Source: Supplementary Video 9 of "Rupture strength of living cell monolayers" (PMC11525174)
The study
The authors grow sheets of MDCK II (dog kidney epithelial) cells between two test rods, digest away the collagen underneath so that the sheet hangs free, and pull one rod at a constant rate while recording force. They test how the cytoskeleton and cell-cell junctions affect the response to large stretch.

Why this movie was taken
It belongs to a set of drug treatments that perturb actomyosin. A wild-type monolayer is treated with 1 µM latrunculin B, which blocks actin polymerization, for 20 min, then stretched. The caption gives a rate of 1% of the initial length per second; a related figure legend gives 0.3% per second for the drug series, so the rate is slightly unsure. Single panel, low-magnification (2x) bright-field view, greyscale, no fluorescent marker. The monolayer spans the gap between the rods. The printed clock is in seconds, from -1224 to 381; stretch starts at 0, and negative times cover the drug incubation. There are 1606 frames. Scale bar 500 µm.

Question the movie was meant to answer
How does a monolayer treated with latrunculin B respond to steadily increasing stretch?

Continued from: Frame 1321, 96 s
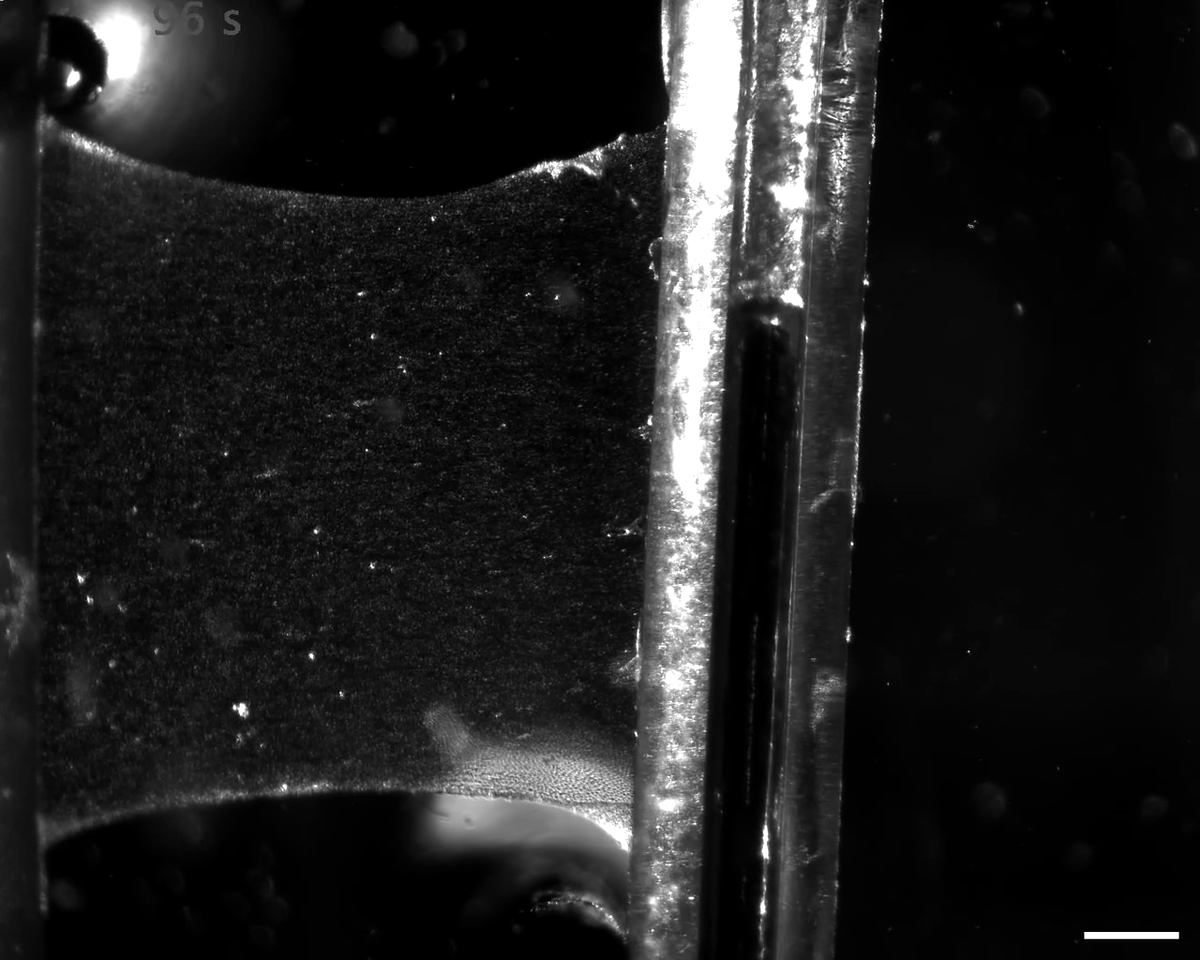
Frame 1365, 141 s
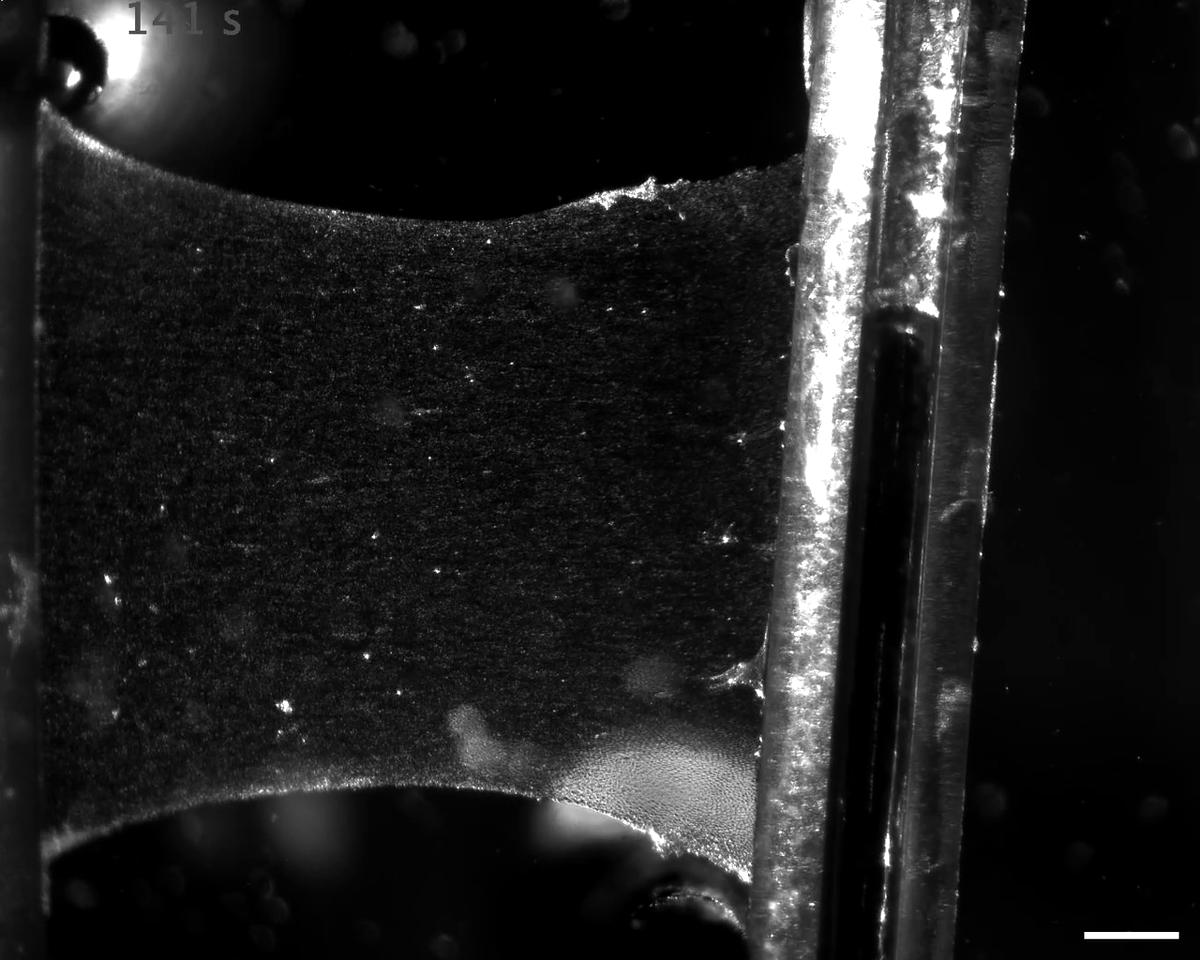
The cells now span more than twice their resting gap and still transmit load as one sheet: the gap grows steadily from about 3.2 to 4.0 mm, roughly 130% strain. The cells themselves are stretched less: central specks separate by only about 12%, against 21% for the gap, and have lengthened by about 85% since rest. Ragged clumps that had sat against the moving rod now lie 150 µm or more inside it, so sheet is probably being drawn off that rod, with strong local stretching as an alternative; the stationary side also lengthens disproportionately, by more than a third.

The waist now narrows clearly, by about 110 µm or 3–4%. Central area still rises, so the cells must keep thinning if volume is conserved. Beside the scattering clump, the free edge slips about 100 µm inward along the moving rod, gradually and without recoil.

No hole opens. Junctions thus hold at very large strain despite presumed actin loss; keratin is a plausible load bearer, but untested here.

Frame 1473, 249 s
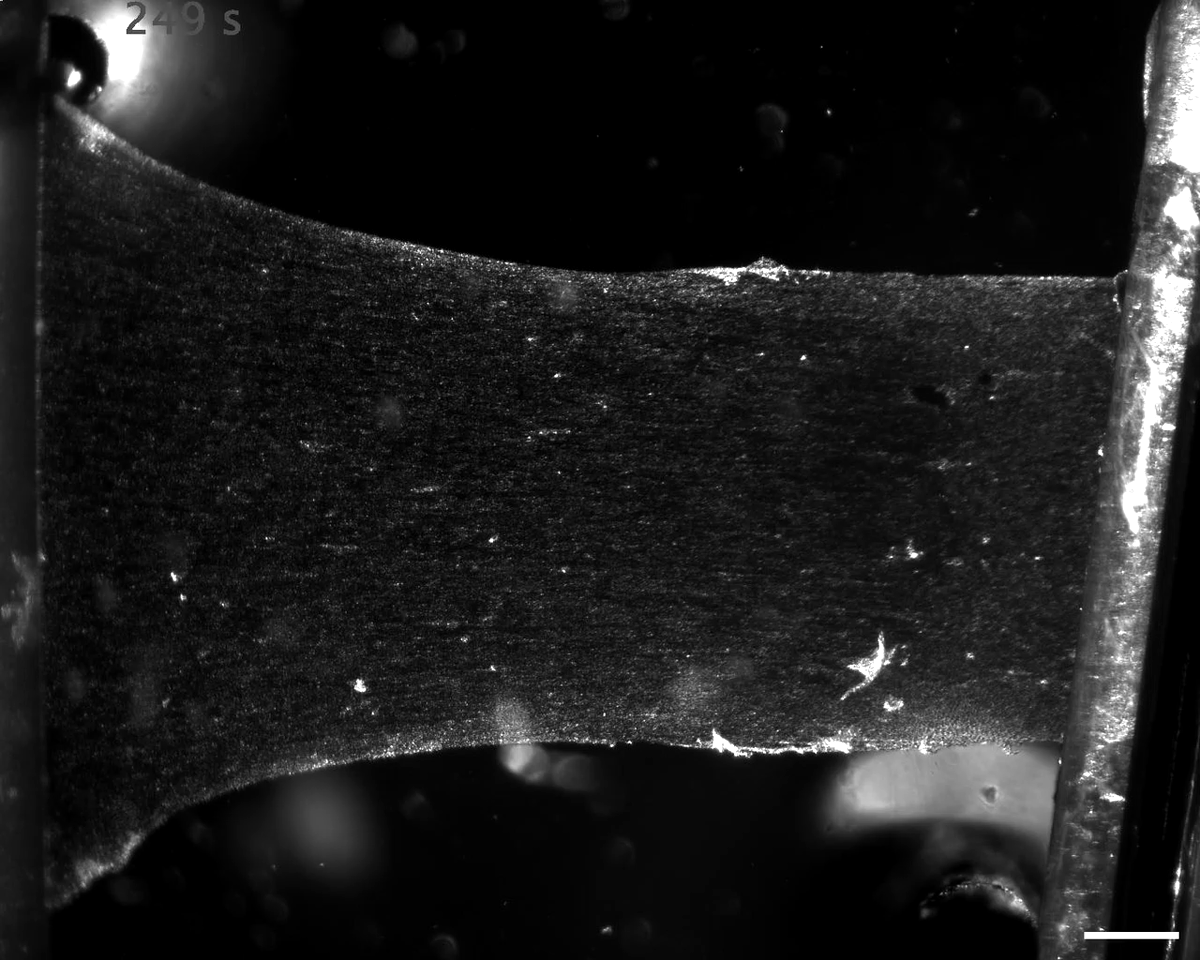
The monolayer is losing its anchorage at the moving rod and starting to fail, although most cells still hold together. As the gap grows from about 4.0 to 5.8 mm (roughly 230% nominal strain), the attached margin there shrinks from about 3.8 to 2.5 mm. One corner creeps inward gradually. At the opposite corner a notch opens between sheet and rod from about 165 s, leaving an outer strip of cells whose tip loses its grip between 186 and 189 s; the flap is soon drawn into the edge. Nearby, a taut two-legged strand parts from the rod one leg at a time, at about 163 and 182 s, and retracts into a clump. Adhesion to the rod, or tissue beside it, is yielding before the central junctions.

Central specks separate by only about 19%, against 44% for the gap, confirming that rod separation overstates cell strain. With the waist narrowing about 16%, central area hardly changes, so thinning there has probably slowed.

A hole starts inside the sheet as a dark slit at about 234 s, some 1 mm from the moving rod. It grows slowly for 12 s, then reaches about 200 µm by 249 s, with a smaller gap beside it. Junctions or cells have failed there; keratin may still bear load elsewhere.

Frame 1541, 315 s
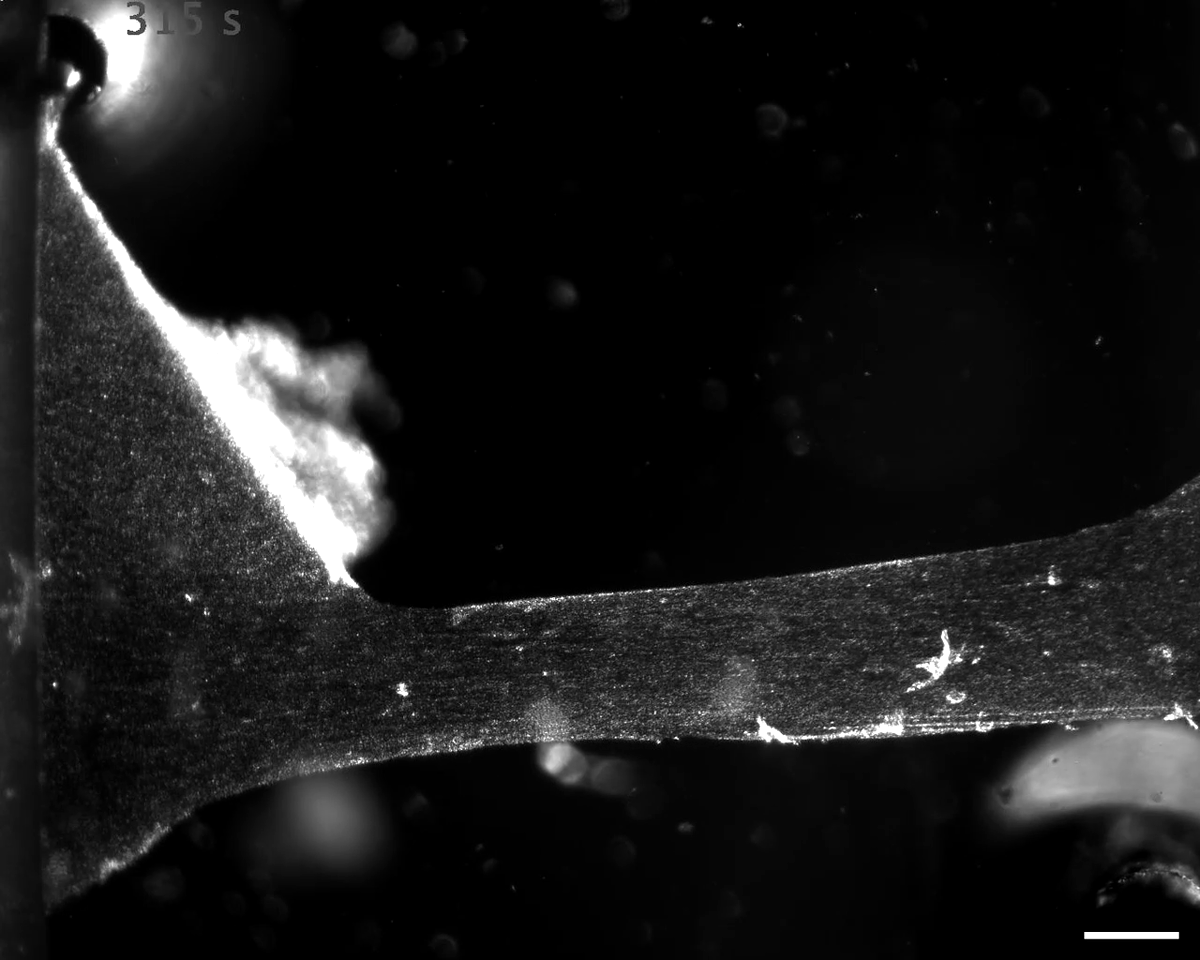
The monolayer tears through much of its width, and the surviving cells carry the load in a narrowing strip. Within 3 s of the last frame the small gaps become one hole about 1.2 mm long and 0.9 mm wide, so slow growth has turned into runaway fracture. Only a ligament some 0.2 mm wide separates it from the nearer free edge, and this severs by 255 s. The sheet thus fails from an interior hole outward, not from its margin inward. Remnants recoil toward both rods, showing the cells still stored elastic tension despite latrunculin B.

Fracture then slows and turns. The uncut strip drops from about 2.5 to 1.3 mm wide as the hole opens, then to about 0.8 mm by 315 s. The notch advances some 1.8 mm toward the stationary rod, mostly along the pull, with another quick advance after 306 s. The unloaded flap folds or rolls into a strongly scattering pile.

Specks in the strip separate by only about 5%, so splitting and probably release from the moving rod, now out of view, absorb much of the stretch. Its streaked grain suggests cells still aligned under load, probably through junctions and keratin.

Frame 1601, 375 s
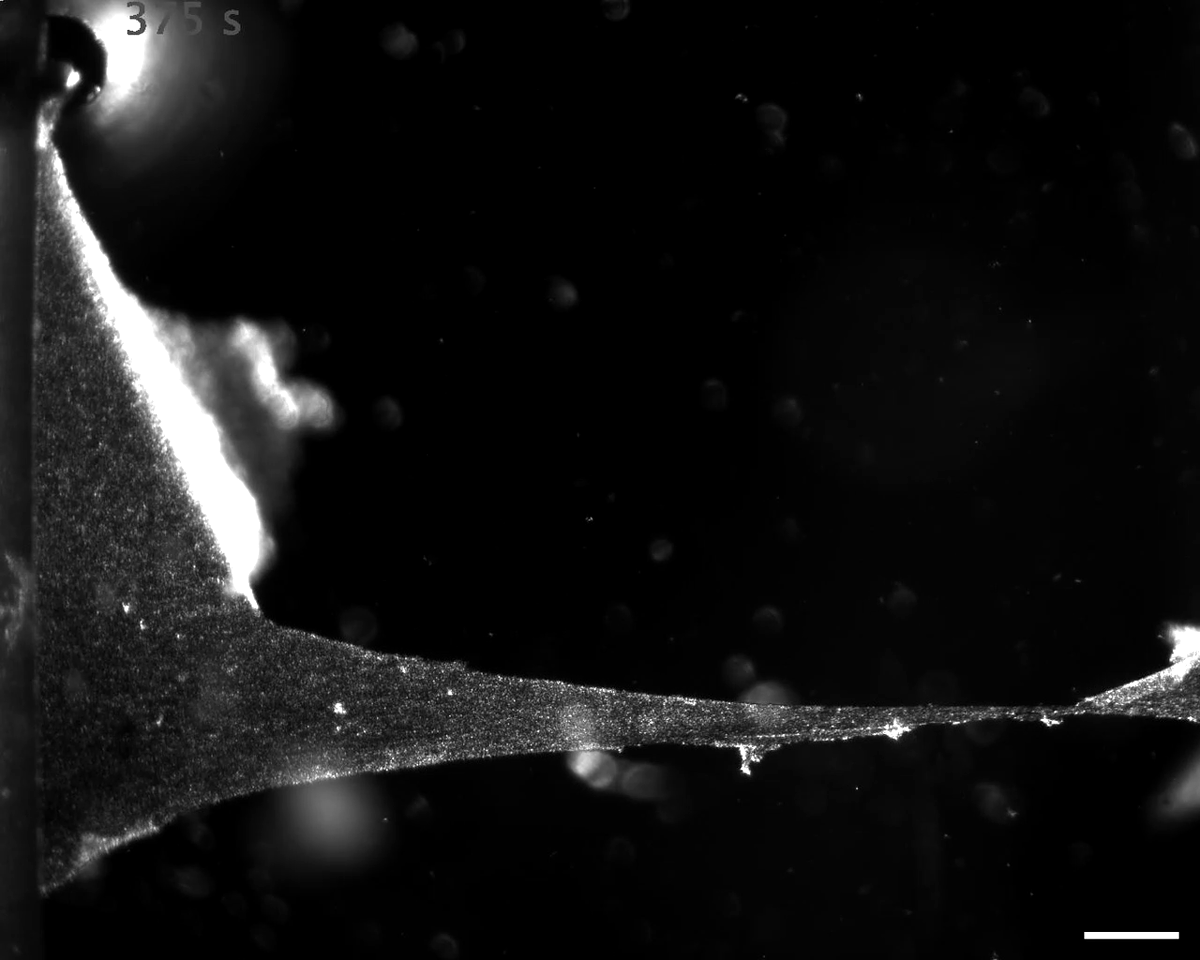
The remaining ligament is tearing down to a thread while the cells it unloads shorten. A new notch appears on the strip's cut edge at about 315 s and creeps toward the moving rod, peeling a sliver of cells back along the edge. After about 327 s it accelerates and cuts deeper, its front advancing some 2 mm by 345 s before slowing to about the rod's pulling speed. The severed tissue on that side rolls into a dense pile, and the narrowest bridge shrinks from roughly 0.8 mm to under 100 µm, about a few cells wide.

Near the stationary rod, one speck's distance to the rod falls by about 17% and another's, beside the torn flap, by about 40%. The broad base thus recoils mostly during the fast tearing, presumably because a thinner bridge transmits less force. Specks along the bridge instead separate by about 11–23%, so stress concentrates there.

The cells therefore still recover elastically despite presumed actin loss, probably through keratin and residual cortex. The bridge remains continuous at 375 s, so junctions within it still hold, but final separation has not been seen.

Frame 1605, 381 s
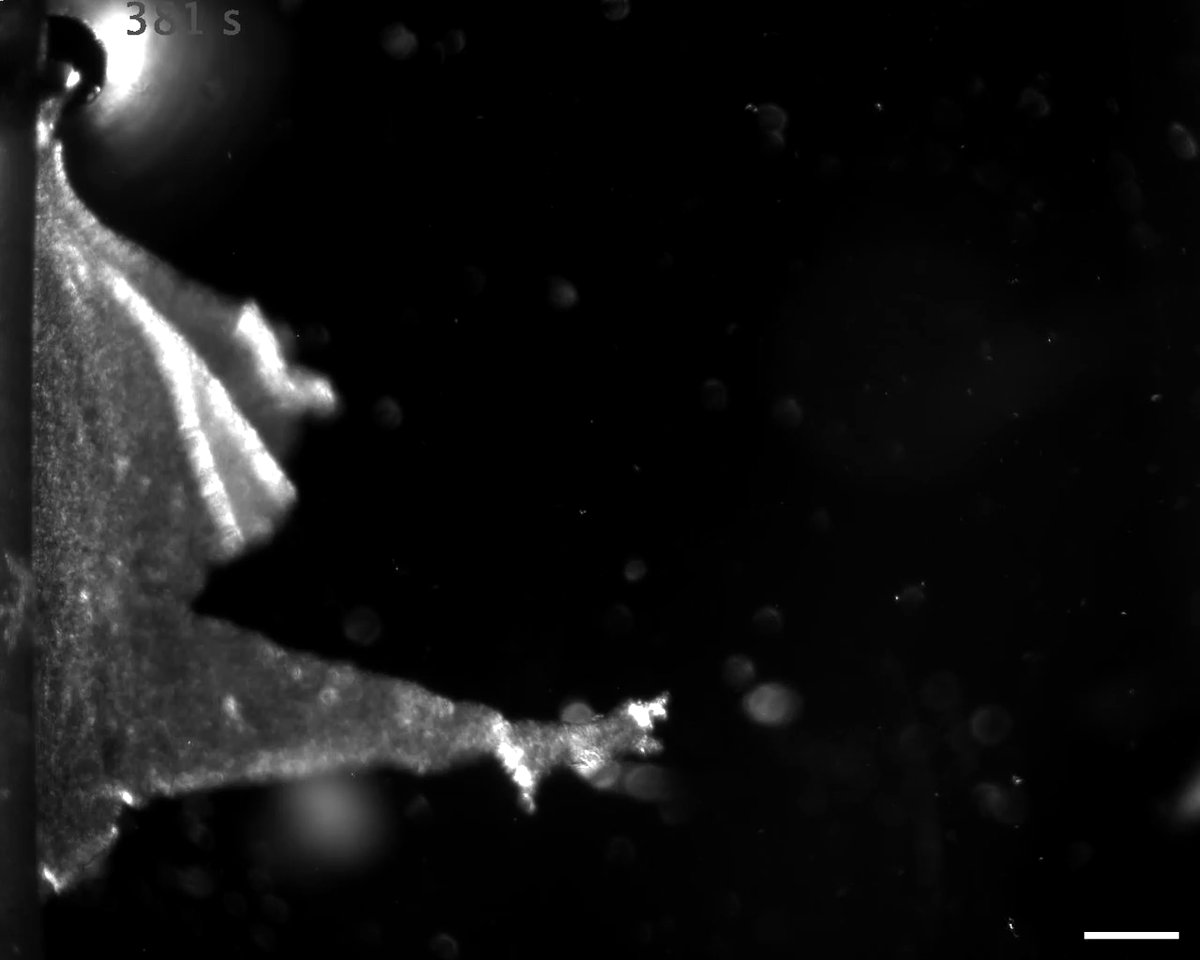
The monolayer fails completely: the last bridge breaks between 375 and 378 s, probably at or near its narrowest stretch. The break itself is not resolved, and the piece left on the moving rod is out of view.

The stationary-side tissue recoils at once. Its new ragged end retreats more than 1 mm in the first 3 s, then about 0.7 mm in the next 3 s. Specks along the bridge and its base end up about 30–35% closer to the rod, and parts of the old bridge widen. Its cells therefore regain shape elastically, with viscous resistance from tissue and medium probably slowing them; recoil is not clearly finished.

Released tension also lets the base buckle and sag, so its grain blurs, the rolled pile opens into ridges, and a free edge kinks. The base stays anchored, so this last break ran through cells or junctions rather than the stationary attachment. Latrunculin-treated cells thus kept elastic cohesion to extreme strain, consistent with a keratin-desmosome contribution, though without a control or force the drug's effect cannot be quantified.

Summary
The MDCK monolayer hangs between two rods, so its cells pass load through cortical actin, junctions and keratin. Latrunculin B probably depletes the first of these. During incubation the free edges creep outward by roughly 20–40 µm in the first 400 s and then hold, while the interior, after a brief 1% contraction, spreads slowly between the rods until stretch begins at 0 s. Tissue scatter rises by about 20%. The cells then lengthen as a continuous sheet, reaching about 20% nominal strain at 21 s and 130% at 141 s, while the waist first widens, then narrows slightly, and the cells probably thin. Specks show that the centre stretches less than the gap, with extra length coming from tissue beside both rods. One corner at the moving rod notches from about 165 s and lets go by 189 s. A slit opens inside the sheet at about 234 s, grows slowly, becomes a hole more than 1 mm long by 252 s and severs a margin by 255 s. The fracture then advances in bursts, mostly along the pull, leaving a ligament that breaks between 375 and 378 s. The tissue left on the stationary rod recoils.

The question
The movie answers partly. The treated monolayer stays intact at rest and stretches without a visible interior hole until about 234 s, at some 215% nominal strain; central specks show that cells there have roughly doubled in length. Failure follows in stages: detachment at the rod (165–189 s), an interior hole (234–252 s), tearing (by 255 s) and final separation (375–378 s). The paper's DMSO-treated sheet, pulled at nearly the same rate, fails in much the same way: a hole near the moving rod by about 256 s, a cut margin by about 271 s, and a thread still holding at 400 s. So this sheet does not need an intact, fully dynamic actin cortex to survive large stretch, and no large loss of extensibility is evident. With one sheet each, no force and no measure of remaining F-actin, the movie cannot show whether stiffness or strength changed. Latrunculin leaves some junctional F-actin in mature MDCK monolayers (PMC4043320), so residual actin may contribute. Release of tissue at the rods makes nominal strain an overestimate.

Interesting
1. Actomyosin loss reverses the resting drift. By the end of incubation, this sheet had lengthened internally by nearly 2% between the fixed rods, whereas the DMSO sheet shortened by more than 4%; a blebbistatin-treated sheet also spread, by about 1%. Moderate confidence: one sheet each. Force recording during incubation, plus phalloidin staining, would test this. The rise in scatter was not seen in those two sheets and may reflect cells becoming rounder; its cause is unknown.

2. Fracture starts as a hole inside the sheet near the moving rod, grows slowly for about 12 s, then runs away within about 3 s and turns along the pull. The DMSO sheet also failed from a hole near the moving rod, so this site may reflect stress or thinning there more than the drug. Junctions between elongated, aligned cells may also offer an easier path lengthwise. I am confident of the path, not the cause. High-magnification imaging of E-cadherin and keratin at the hole's edge could distinguish these.

3. Tissue recoils promptly after the break, with specks ending about 30–35% closer to the stationary rod, so cells still store elastic energy. Keratin is a plausible spring, but residual cortex could contribute, and latrunculin B itself makes keratin retract and bundle in keratinocytes (PMC7924876); confidence in keratin is low. Other work suggests that adherens junctions set monolayer tension while desmosomes limit the strain at failure (PMC4043320). Comparing recoil in keratin-disrupted monolayers, with and without latrunculin, would test it.

